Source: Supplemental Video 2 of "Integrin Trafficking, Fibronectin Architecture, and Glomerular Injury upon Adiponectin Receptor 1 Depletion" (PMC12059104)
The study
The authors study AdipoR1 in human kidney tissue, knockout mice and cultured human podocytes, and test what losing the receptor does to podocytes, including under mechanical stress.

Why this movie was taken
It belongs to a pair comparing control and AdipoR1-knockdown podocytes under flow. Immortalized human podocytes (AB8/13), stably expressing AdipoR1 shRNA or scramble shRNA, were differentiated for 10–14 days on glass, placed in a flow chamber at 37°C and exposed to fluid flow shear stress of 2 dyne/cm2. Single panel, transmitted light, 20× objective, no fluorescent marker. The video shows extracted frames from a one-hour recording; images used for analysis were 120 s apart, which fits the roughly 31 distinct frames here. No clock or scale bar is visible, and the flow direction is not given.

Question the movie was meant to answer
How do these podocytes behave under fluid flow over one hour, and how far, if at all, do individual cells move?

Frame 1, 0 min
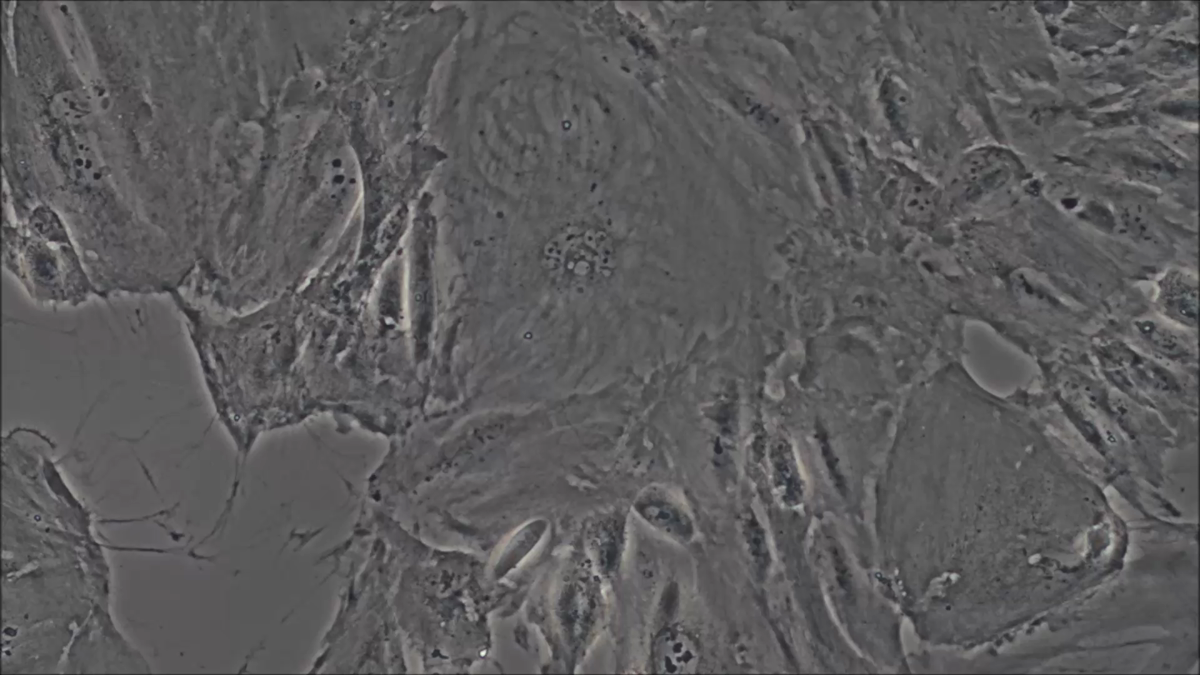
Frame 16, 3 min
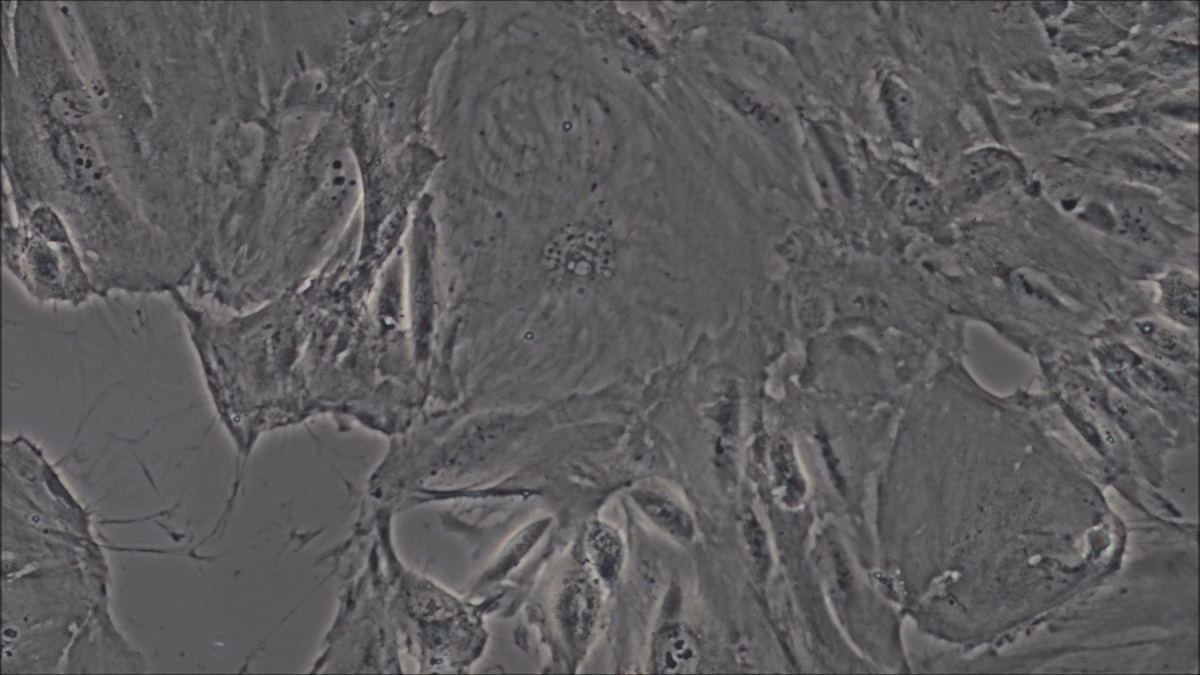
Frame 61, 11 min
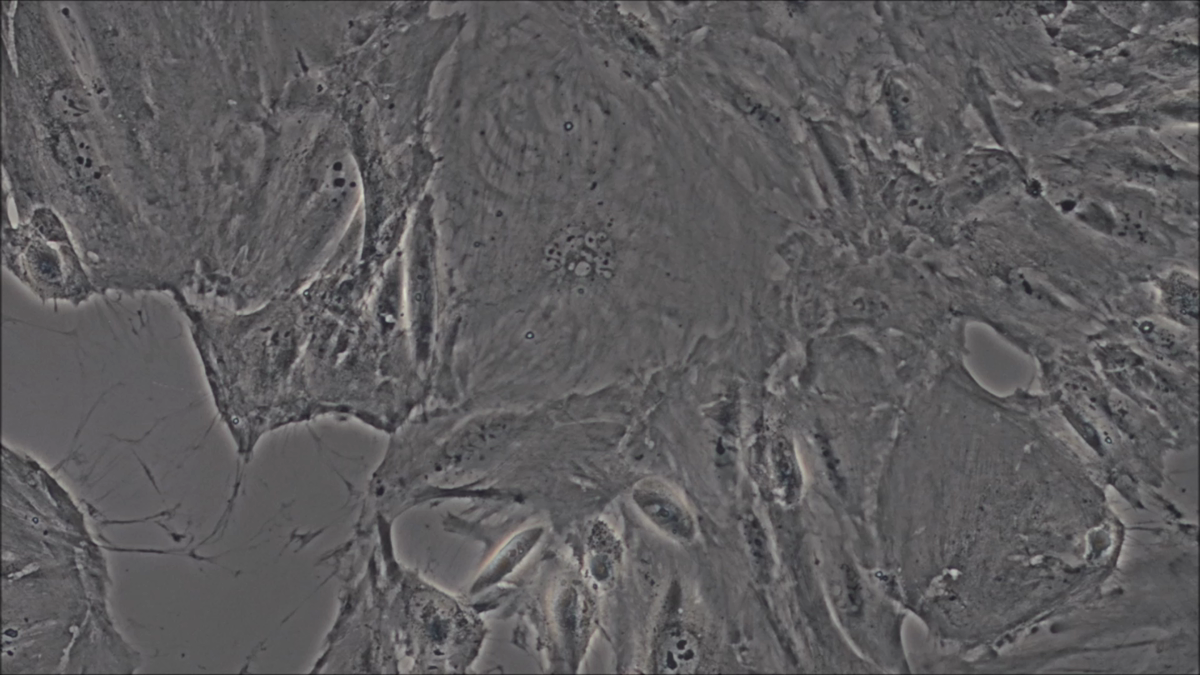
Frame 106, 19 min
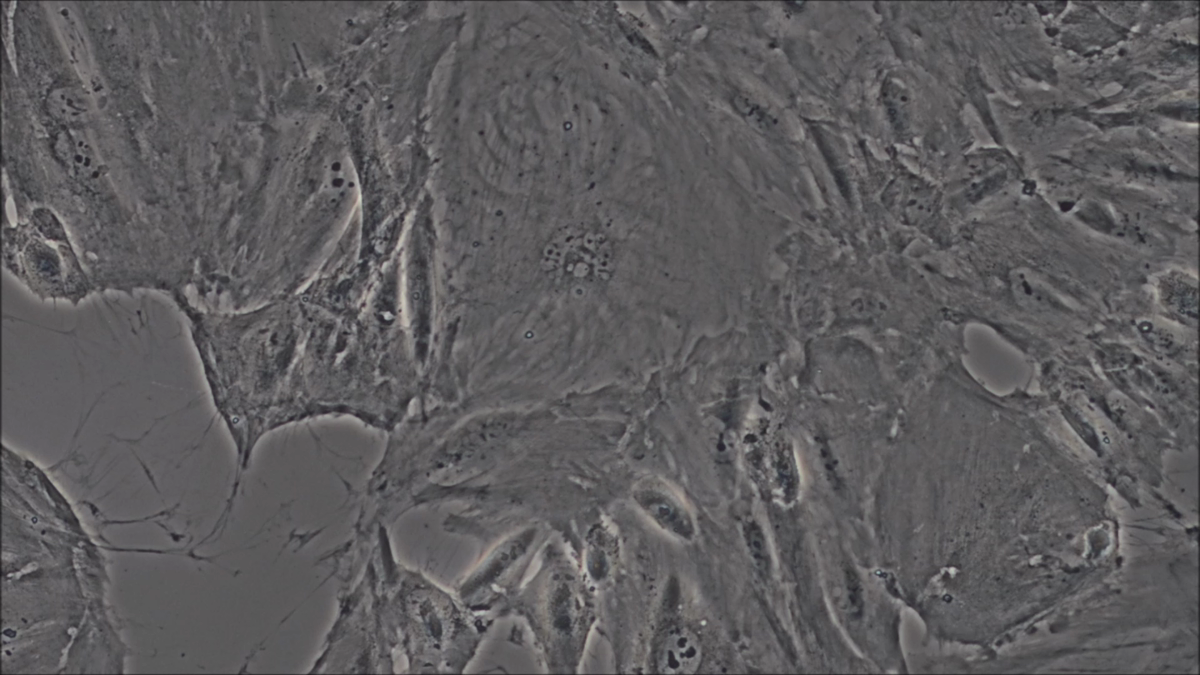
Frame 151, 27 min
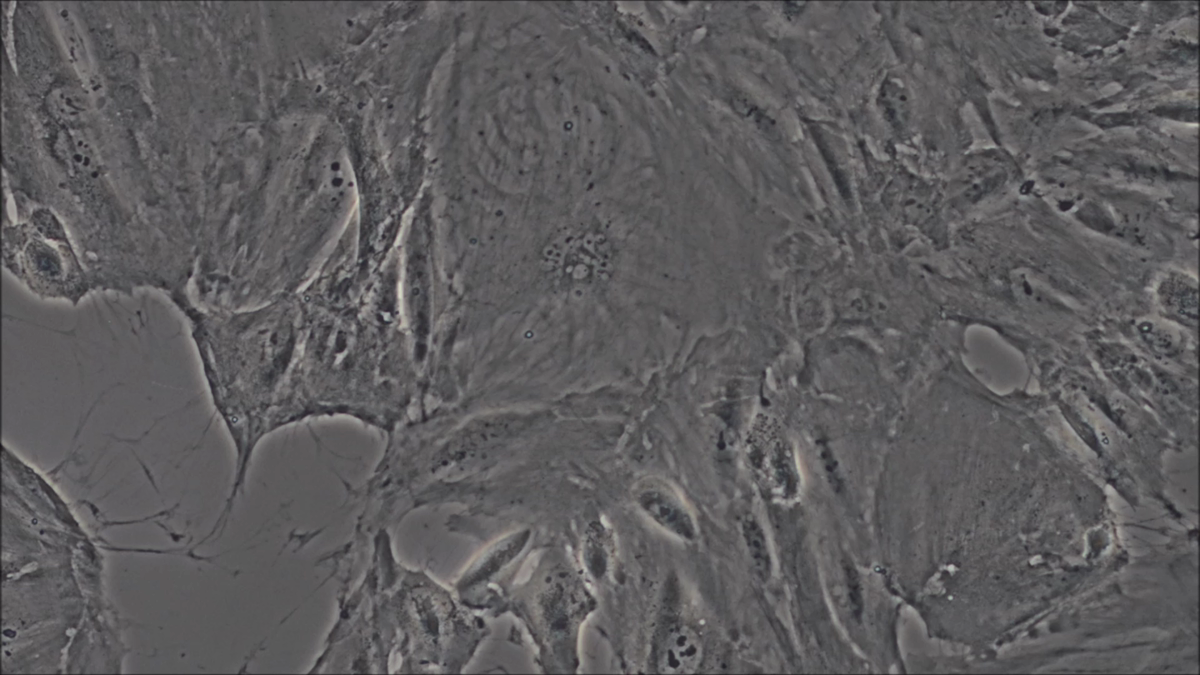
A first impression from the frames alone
Abrupt border tear leaves a straight dark marginal strand that slackens over about ten minutes. Seen: a continuous border at 2 min is an opening with apparently bare glass by 3 min. The arched cell's freed margin carries a straight, dark strand, and the slender cell is stretched by about a third. The strand then shortens, loses its straightness, gains a knob and blends into the margin by about 16 min. Established: cut or failing actomyosin-loaded borders recoil quickly. Inference: the layer stores tension. The strand is a recoiled fold or actin cable, and its decay may give a relaxation time for the freed cortex. The tear comes so early that it may be a response to flow onset, but neither the onset time nor a static control is available.

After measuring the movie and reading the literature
A cell border tears, leaving a fading strand
In one place in a sheet of cultured kidney podocytes under flow, a border between cells pulled apart between two consecutive pictures, leaving a dark, nearly straight strand on the freed edge that faded over about 20 minutes while the hole was slowly refilled.

What could not be tested comes first: there is no actin, myosin or junction label, no imaging inside the decisive step, no static control and one movie per arm. Cause and mechanism are therefore open.

One border tear is clear. Between the first and second distinct pictures, the border below the big central cell opens on both sides. Bare area in that window goes from 1 to 2095 px, does not grow further, and shrinks to 345 px by the end. A dark band about 125 px long appears on the upper margin, 31 grey levels darker than before against a chance maximum of 8.9. A second, shorter band appears beside it.

The clock needed repair. The file has 23 distinct pictures. Two later steps hide about 4.7 and 5.7 ordinary intervals, but the tear step equals about 1.6, so about 2-4 min at the paper's sampling.

The strand does not measurably slacken: its main span stays within 0.7 px of straight. It fades, half by about 8-9 min and to baseline by roughly 20 min. The fading is uneven: half-loss at 3.6, 9.7 and 11.1 min in its right, left and middle thirds, and at 3.9 min in the second strand. One strand fits a sigmoid better, the other an exponential. A single cortical relaxation time is not supported.

For stored tension the evidence is modest. Texture beyond 160 px moves 1.35 px on average, 0.60 px outward, more than in eight ordinary steps or three double steps, and a patch to the right moves 4.4 px. A small shift of the whole picture may explain part.

The best reading is local detachment, followed by gathering of the freed lamella into a folded or bundled edge. Thin lines and a patch matching a streak from before the tear fit this, though the match weakens with time. A further opening with a strand is in the last picture, but after a long gap. The control also forms a dark band at a withdrawing edge, which later breaks and disperses. The band is therefore not specific to knockdown.

The paper's text, Figure 6 and Supplemental Figure 7 do not report tears or strands. The nearest known work shows cortical actin recoiling as an endothelial gap opens and is refilled. What remains new is one podocyte example under flow in which the band's fading can be followed.

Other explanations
(a) Ordinary lamellar withdrawal sampled coarsely, without elastic recoil: about 35% against recoil within the retraction picture. FOR: 2-4 min sampling; the control builds a dark marginal band at a withdrawing edge over several pictures. AGAINST: two-sided opening finished in one step, small outward excess of motion.
(b) Splice or long hidden interval at this step: about 5%. FOR: the file has two such gaps. AGAINST: about 1.6 ordinary steps. It does apply to the picture 22->23 opening, which cannot be called abrupt.
(c) Focus or compression artefact: under 3%. FOR: sharpness changes in blocks of pictures. AGAINST: far outside the null.
(d) Triggered by flow onset or debris: cannot tell, about 20%; onset and direction not given.
(e) Caused by AdipoR1 knockdown: cannot tell. One movie per arm, and the marginal band also occurs in the control, so the band is not specific to knockdown. The control is sparser and changes faster (lag-1 correlation 0.93 against 0.96).

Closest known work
Nearest: PMC4320108 (opened at passages). HUVEC with GFP-actin after thrombin: sudden recoil of pre-existing cortical actin fibres ending at junctions, with cell retraction and a gap, then lamellipodia fill the gap. Same: border failure, recoil, refilling. Different: cell type, drug trigger, labelled actin. Left as new: a podocyte example under flow, and a band followed while it fades; the passages read do not describe such a band.
PMC6497229 (opened at passages): spontaneous gaps in HUVEC on glass, 3 min interval; same kind of gap, no strand in the passages read.
PMC5490010 (opened at passages): actomyosin cable round a hole through one cell, accumulating during opening; here the band lies at a border and fades.
PMC8396467 (not opened, listing): stretch-induced endothelial gaps.
No podocyte equivalent surfaced; the search covers titles and abstracts of open papers only.

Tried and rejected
Long hidden interval at the tear (the same test finds both real gaps). Drift or focus. Chance dark line. Bowing of the strand. One exponential time, and equally one sigmoid for all strands. My earlier statement that far-field motion matched quiet steps: withdrawn after eight ordinary and three double steps. My earlier statement that no band like this occurs in the control: withdrawn. Automatic new-dark-band search: found the first strand only as a 46 px part, plus the second strand, and missed the control band that forms gradually, so its low control count is not evidence of absence. Automatic bare-area search: confounded by sharpness changes in the control, so no tear rate. Left dark strip as a third strand: confounded.

